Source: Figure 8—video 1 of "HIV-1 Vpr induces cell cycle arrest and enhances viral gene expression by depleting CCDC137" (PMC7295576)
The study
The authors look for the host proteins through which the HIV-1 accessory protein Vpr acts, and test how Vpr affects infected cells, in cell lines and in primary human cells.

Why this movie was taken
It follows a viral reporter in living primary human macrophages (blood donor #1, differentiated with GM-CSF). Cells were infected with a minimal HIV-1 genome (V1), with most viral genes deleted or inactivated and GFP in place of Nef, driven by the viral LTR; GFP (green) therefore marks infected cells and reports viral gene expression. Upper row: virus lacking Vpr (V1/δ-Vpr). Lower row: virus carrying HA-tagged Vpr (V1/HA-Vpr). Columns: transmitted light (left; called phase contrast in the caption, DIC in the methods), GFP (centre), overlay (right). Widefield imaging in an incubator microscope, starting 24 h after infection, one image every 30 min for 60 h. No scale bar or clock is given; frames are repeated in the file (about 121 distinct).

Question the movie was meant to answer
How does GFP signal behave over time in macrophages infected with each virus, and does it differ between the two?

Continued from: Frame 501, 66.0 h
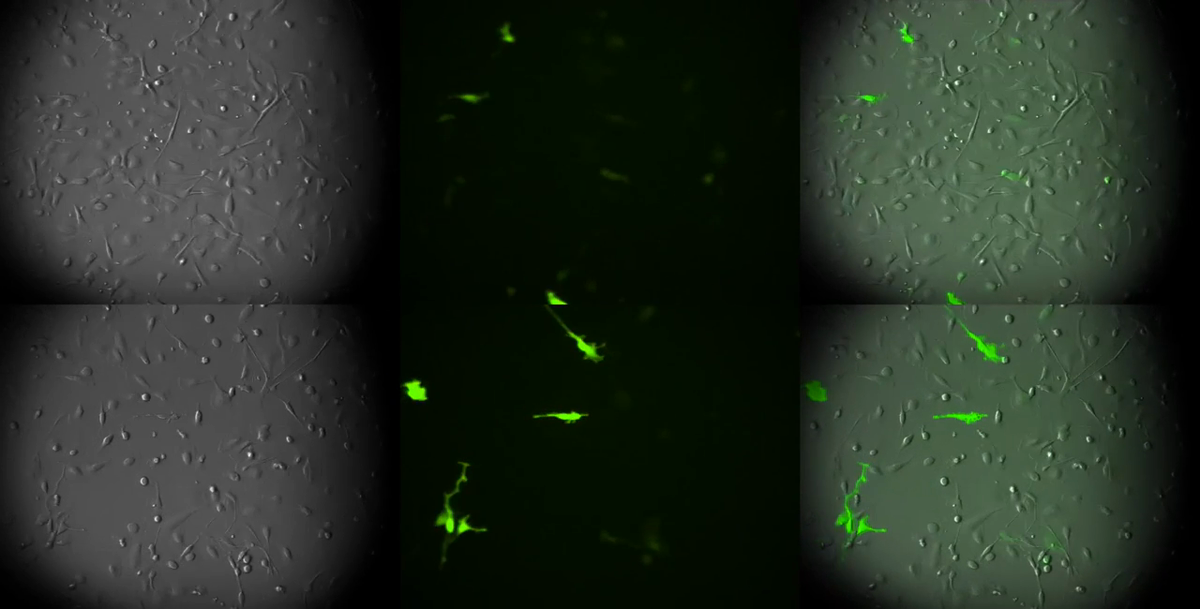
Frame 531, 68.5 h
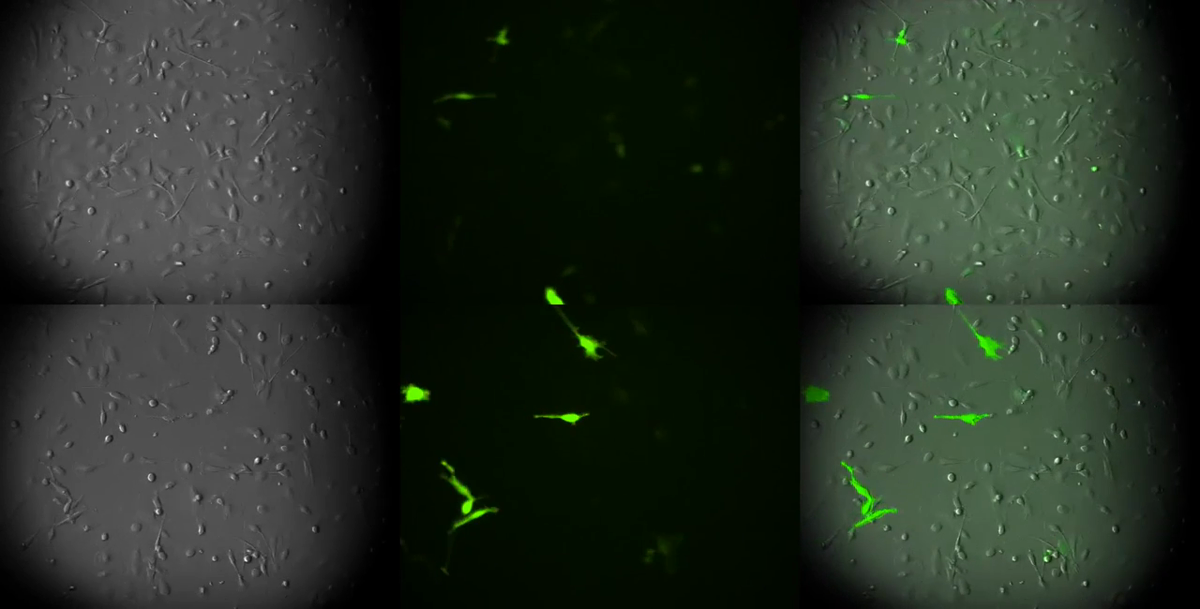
The clustered Vpr expressers remodel most here, because one macrophage climbs along another. The dimmer newcomer, having slipped behind the oval cell, spreads at the base of the oval cell's long kinked process from 66.5 h. It then moves along that process and by 68.1 h lies beside it as a stout spindle, whose tip swings sideways with the process. The two separate tips at 68.5 h show that two cells overlap, so this is probably contact guidance along a neighbour rather than cytoplasm pushed into a process. The third cell withdraws its arm by 67.3 h, then stretches into a spindle at a new angle, while the oval body between them changes little. The cluster's total GFP creeps up, so local brightness reflects overlap and shape on top of slow accumulation.

The roaming Vpr macrophage stalls after its latest reversal. Its body smooths into a spindle and its tail stays extended, so the protrusions I noted at 66.0 h have not yet become a productive front.

Without Vpr, the very bright newcomer moves further into view. Another expresser elongates; its peak dips while its total holds, so it is spreading the same GFP. I see no clear new activation in either culture.

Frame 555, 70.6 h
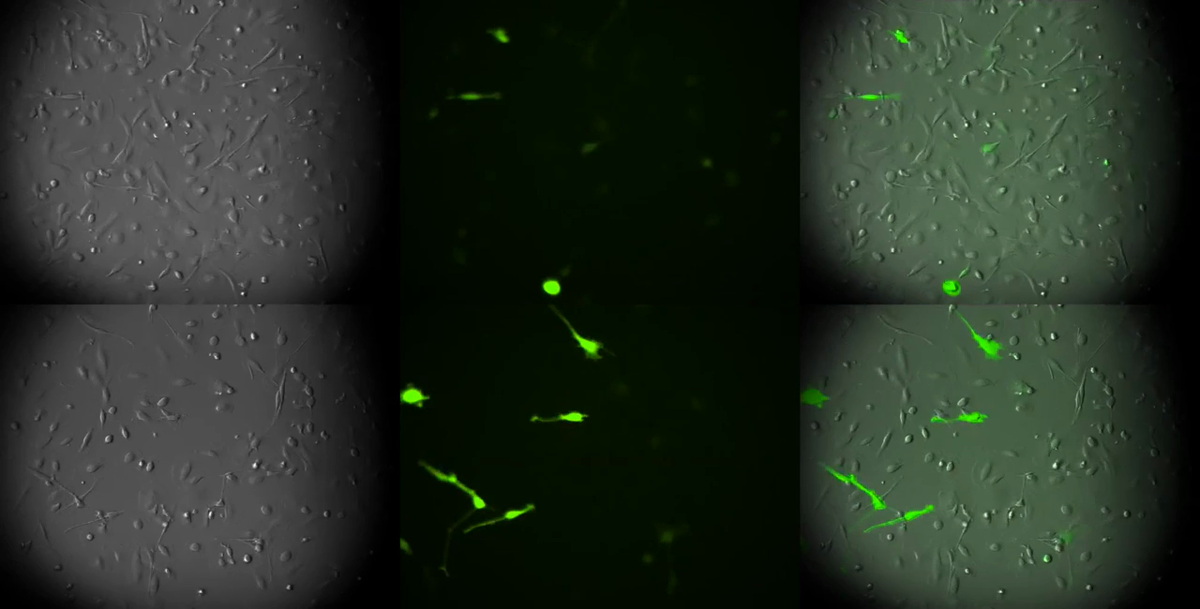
The clustered Vpr expressers are spreading apart by stretching. The lower spindle advances its inner tip steadily while its tail follows slowly, lengthening the cell by roughly half. Its bright body moves toward the front and the rear thins, so protrusion is probably outrunning rear release. The upper cell, lying along the oval cell's process, extends outward and dims slightly as it thins, while a short inner arm at the junction is withdrawn by 70.2 h. The oval cell between them also has a second long, faint, kinked process, exposed as its neighbour moves away.

The roaming Vpr macrophage remains stalled: its tether buckles and its tail tip thickens by 70.6 h, but the body hardly moves.

Without Vpr, the bright newcomer rounds up by 69.5 h while moving fully into view, and keeps strong GFP. Rounding may mean weaker adhesion or early death; an earlier bright cell there reversed it. The other expressers there stay weaker, and neither culture shows clear new activation.

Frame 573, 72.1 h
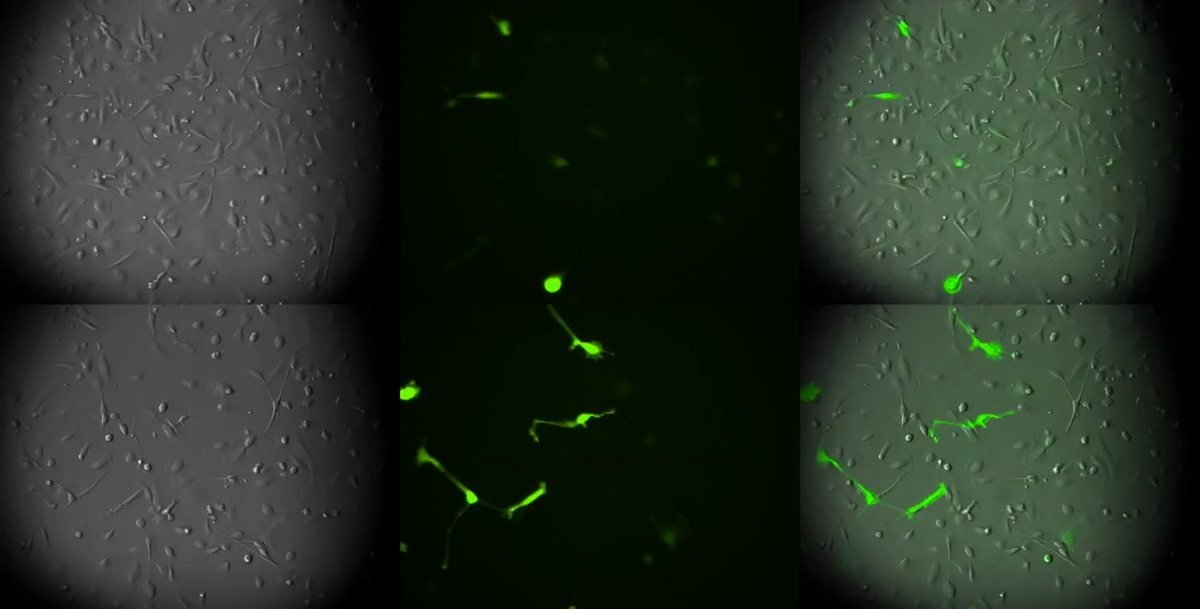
The lower clustered Vpr cell completes the crawl it began with its stretch. It holds its long tail until 71.6 h, then pulls it in within half an hour, shrinking to a short rod of roughly half its length while its front stays put. This supports my view that rear release had lagged; adhesions probably gave way under built-up myosin tension. A faint strand now runs from the oval cell to the rod's rear, perhaps a thin process or membrane bridge, though simple overlap is possible. The upper cell moves its bulk outward into a small fan by 71.6 h, uncovering the thin shaft it had lain along, which is probably still the oval cell's process.

The stalled, roaming Vpr macrophage becomes active again. It grows a slender process from its body, while its tail tip forks and then hooks; a side branch appears at 71.6 h and is withdrawn. The body shifts only slightly, so this is still probing more than travel.

Without Vpr, the bright cell stays round and strongly GFP-positive, so its fate remains open. Neither culture shows clear new activation.

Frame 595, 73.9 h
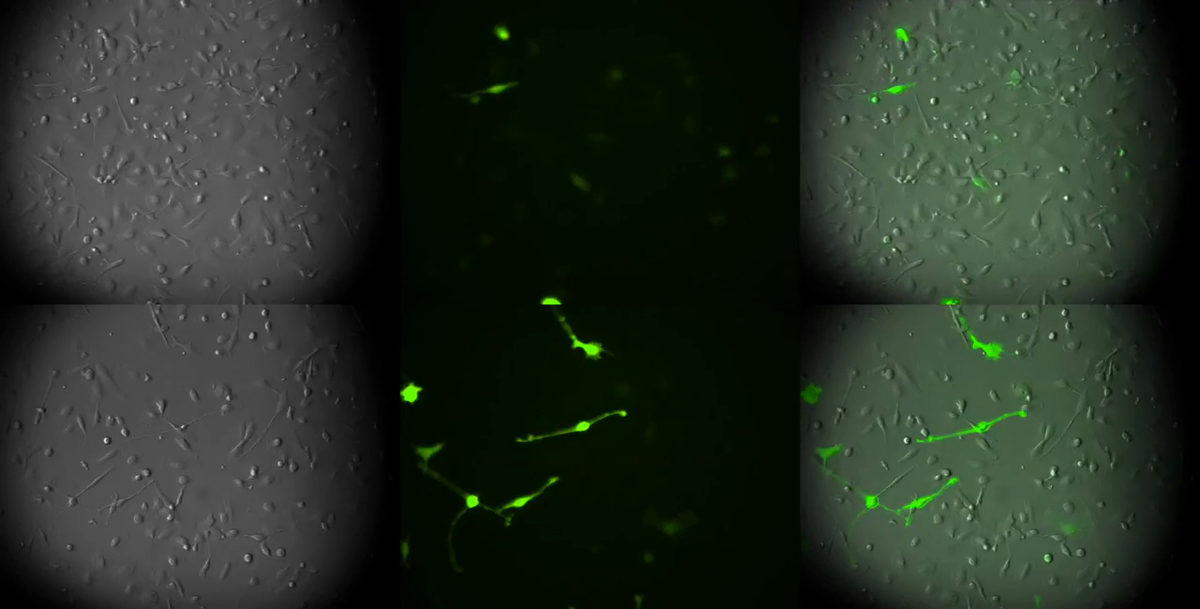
The clustered Vpr expressers probe through separate processes. The oval cell's strand to its neighbour now ends in its own small foot, and the two separate partly as the rod shifts from 72.7 h, so this is probably a process in contact or overlap, not the membrane bridge I considered. The rod forks its front, then moves its body back toward the rear by 73.6 h, leaving a slender, knobbed leading process. The outer fan narrows, sends out a long process by 73.0 h, rounds up, and spreads again by 73.9 h. The strand between it and the oval cell persists unchanged in length through these shape changes, as expected if it belongs to the oval cell.

The roaming Vpr macrophage extends its new process while its hooked tail straightens by 73.6 h. Its body barely moves, probably held between two opposed, adherent ends.

Without Vpr, the bright round cell flattens to an oval, then slips across the field's edge, its GFP still strong. That loss of signal is not silencing, and its fate stays unknown. Two other expressers there continue to gain GFP slowly, but neither culture shows clear new activation.

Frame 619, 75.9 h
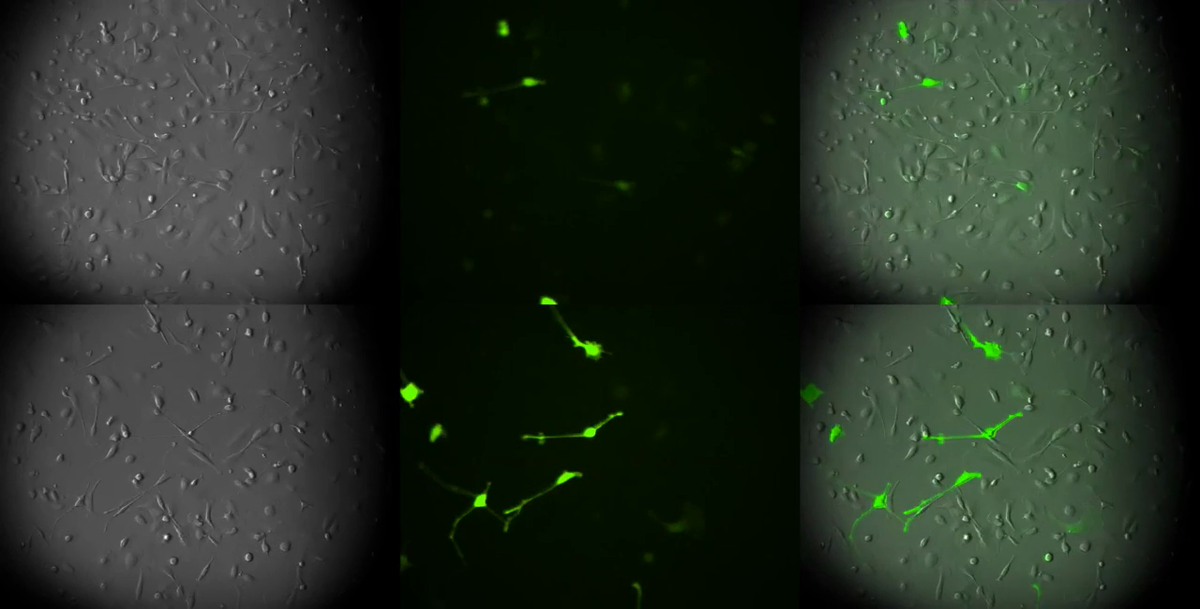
The clustered Vpr expressers separate, which confirms whose strand linked two of them. The outer cell narrows from a fan into a spindle by 74.9 h, then pulls in its far end and becomes a small, compact body by 75.9 h, clear of the strand. The strand stays with the oval cell, fading but still extended, so it is that cell's own process and not a bridge. The rod cell pours its body into its knobbed leading process by 74.6 h and then carries it to the tip, leaving a long tether with a forked, probably adherent foot. The knobbed process was thus a true front.

The roaming Vpr macrophage straightens its tail and shows brief side protrusions near 75.6 h, but hardly travels, consistent with opposed anchored ends.

Without Vpr, two expressers crawl body-first, trailing thin tails, so this motility does not require Vpr. The dimmer one stays dim as it travels, and neither culture shows clear new activation.

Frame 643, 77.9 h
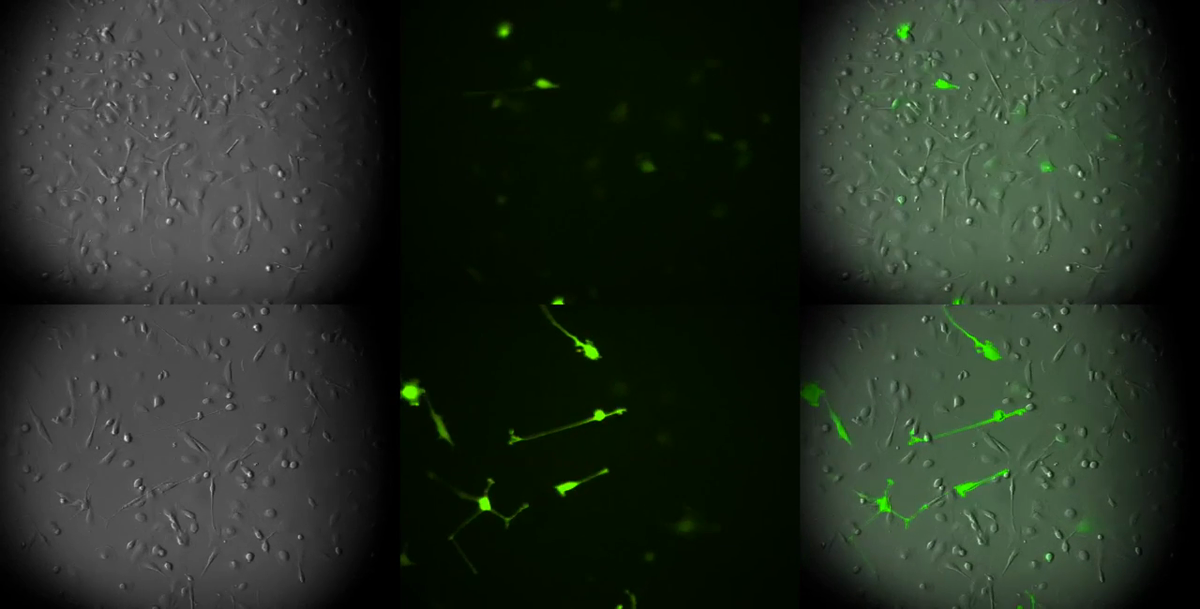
The rod-shaped Vpr macrophage abandons its front and reverses again. Its long tether pulls straight by 76.9 h, then its rear lets go within the next 40 minutes or so. The cell shortens sharply and its cytoplasm pours toward the former rear, which broadens into a wedge by 77.9 h and leaves a thin shaft where the body had been. As before, myosin tension probably built up until adhesions failed. The forked foot stays behind on the oval cell's process, so I was wrong to assign all of it to the rod's tether.

The compact outer cell stretches into a spindle by 76.6 h and dims as it lengthens, a reversible effect of spreading the same GFP. It reaches the round edge cell by 77.9 h, perhaps touching it. The roaming Vpr macrophage straightens and slides its body slightly along its new process, while its tail foot spreads outward.

Without Vpr, the dim crawler pulls in its tail and moves forward. Faint cells there flicker in visibility, so I cannot call new activation.

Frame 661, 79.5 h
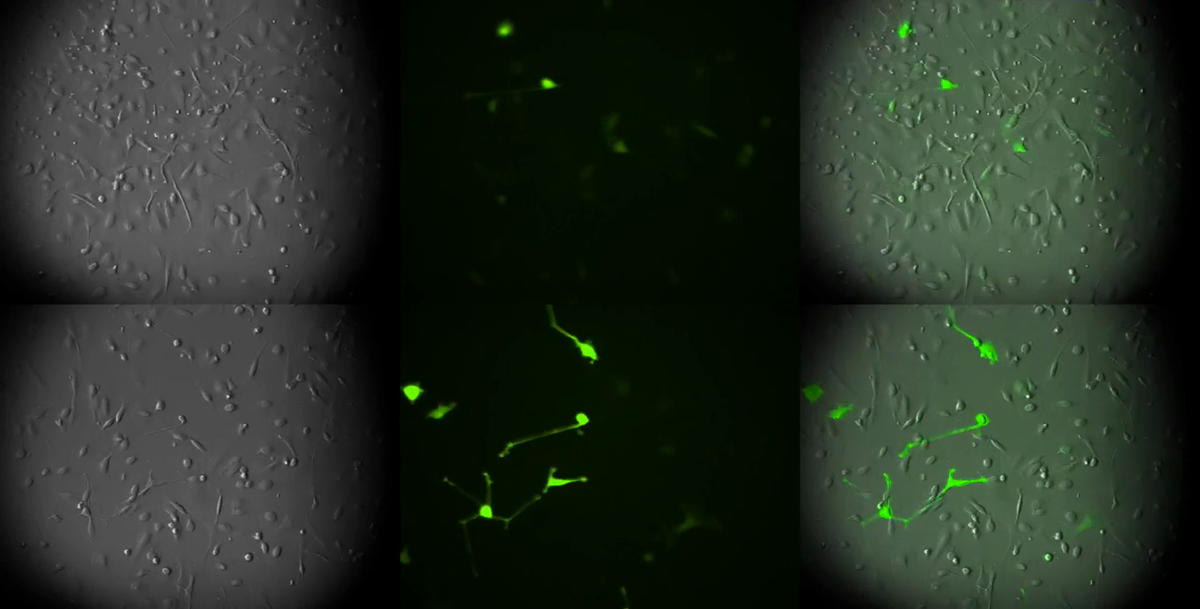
The roaming Vpr macrophage tries to travel along its side process, fails, and reverses again. Its body slides to the process tip by 78.5 h, but that end is withdrawn by 79.0 h. The body rounds up and is drawn back along the tether, while the opposite foot advances and the tether bends by 79.5 h. The front adhesions probably gave way under myosin tension, and the old tail foot may be leading again.

The rod-shaped cell keeps its newest direction: its wedge forks, then broadens toward the oval cell while its thin rear shortens. One lobe meets or overlaps the oval cell's process by 79.5 h. The outer spindle pulls back from the round edge cell by 78.5 h, so any contact was brief; it becomes three-pronged, then compact.

Without Vpr, the dim crawler keeps moving and brightens only slightly, and a bright cell at the field's edge slips out by 79.0 h, which is not silencing. Neither culture shows clear new activation.

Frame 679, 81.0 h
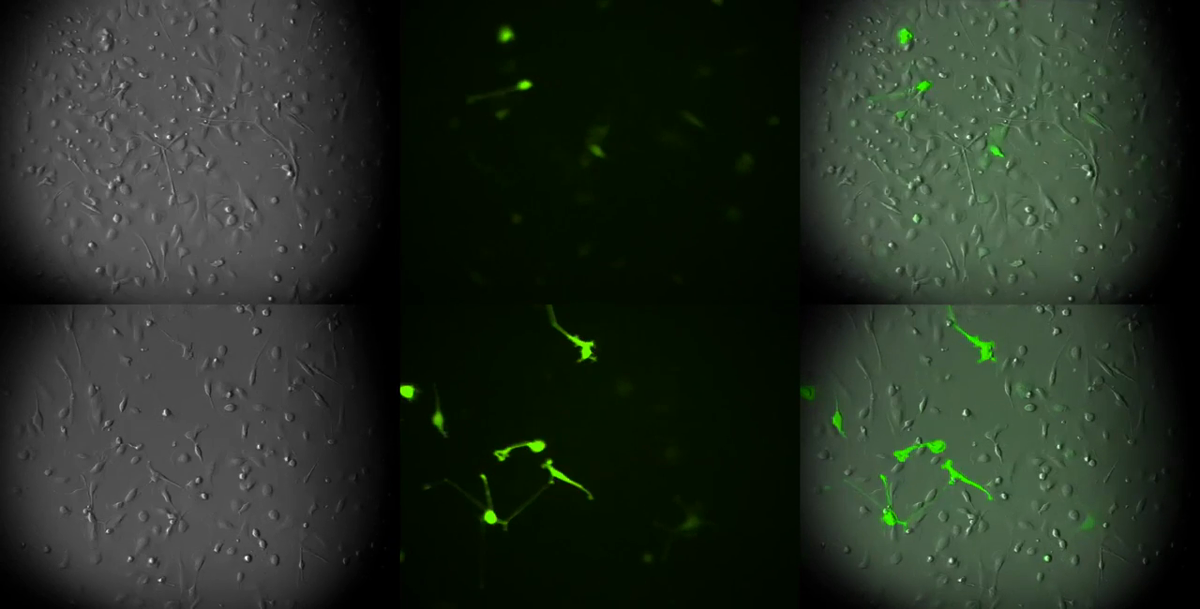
The roaming Vpr macrophage commits to its latest reversal: its old tail foot holds as the front while the body is hauled in. The body slides steadily along the tether until 80.7 h, then jumps inward, cutting the cell to roughly half its starting length by 81.0 h as cytoplasm thickens the foot. The foot itself hardly travels, so this is mainly rear retraction, probably myosin pulling after the weaker adhesions let go.

The rod-shaped cell's wedge resolves into a spindle that still meets or overlaps the oval cell's process, and its other end swings sideways. The oval cell withdraws one short process while others fade. The outer cell turns from lobed to spindle by 81.0 h, and the bright edge cell slips partly out of view, which is not silencing. The upper Vpr cell splits its front into several lobes.

Without Vpr, a tailed expresser moves its body back toward its nearly fixed tail tip, so reversals do not require Vpr. The former dim crawler starts to brighten as it meets a dim neighbour, partly through overlap.

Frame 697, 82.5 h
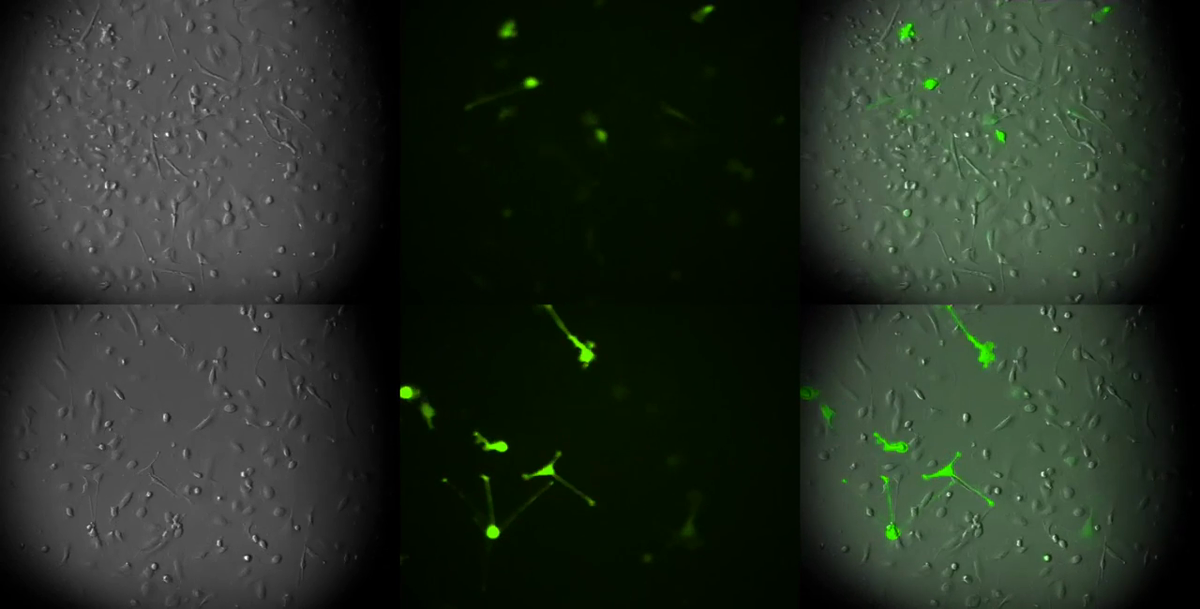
The roaming Vpr macrophage turns its reversal into real travel. Its trailing body is pulled in by 81.5 h, then creeps forward, while its old foot, nearly stationary before, advances with a branched front. Protrusion and rear release are thus coupled again.

The rod-shaped cell does the opposite: its tail tip stays fixed as cytoplasm gathers into a triangular body by 81.5 h, and two front arms diverge until 82.5 h. Competing fronts and an anchored rear probably leave it stretched three ways. It draws clear of the oval cell's process, whose tip stays put, so that junction was at most loose contact or overlap.

The oval cell loses its short side branch by 81.5 h, so the kinked process pulls straight. Its round body then slides away from its fixed process tips, probably still adherent.

Without Vpr, a bright cell enters from 81.0 h across the edge opposite the one where a bright cell left near 79 h, so it is almost certainly a different expresser. The former dim crawler compacts and its peak rises by roughly 40%, through compaction, overlap with a dim neighbour or further accumulation. The tailed expresser holds its position.

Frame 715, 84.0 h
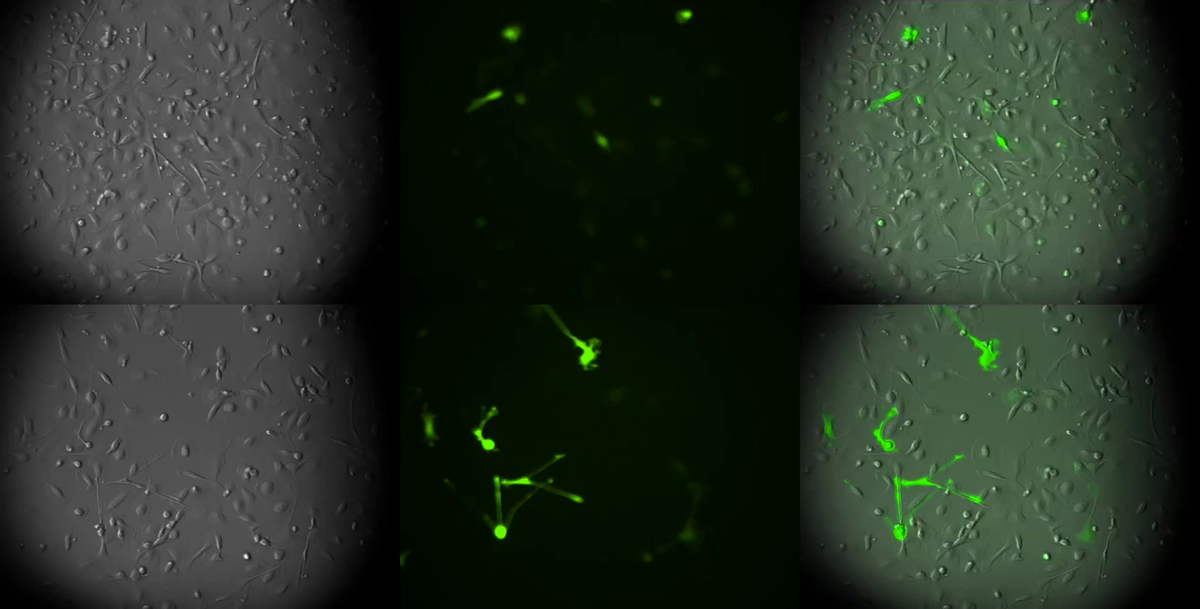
The round Vpr edge cell, once the long spread macrophage already positive at 24 h, probably lyses. Between 82.7 and 83.0 h its intense GFP drops to less than half the peak, leaving a cell-sized ghost at almost the same place that keeps fading to 84.0 h. Exit would leave no ghost inside the field, and silencing of a stable reporter cannot be this fast; leakage through a ruptured membrane fits best, though detachment remains possible.

The roaming Vpr macrophage settles a contest between protrusions. Its front breaks into several thin branches by 83.0 h, then one arm dominates and swings away from the old direction by 84.0 h, while the round body barely moves. Rac activity has probably refocused on one branch. The rod-shaped cell slides its body toward the oval cell's upright process and meets or overlaps its tip by 84.0 h; one rear arm stays fixed and is drawn out, so adhesions still tether it.

Without Vpr, the tailed expresser resumes its reversal, pulling its body to the fixed tail tip, and the newcomer brightens as it compacts fully inside the field. A small spot at 84.0 h is probably a dim spindle cell compacting, not new activation.

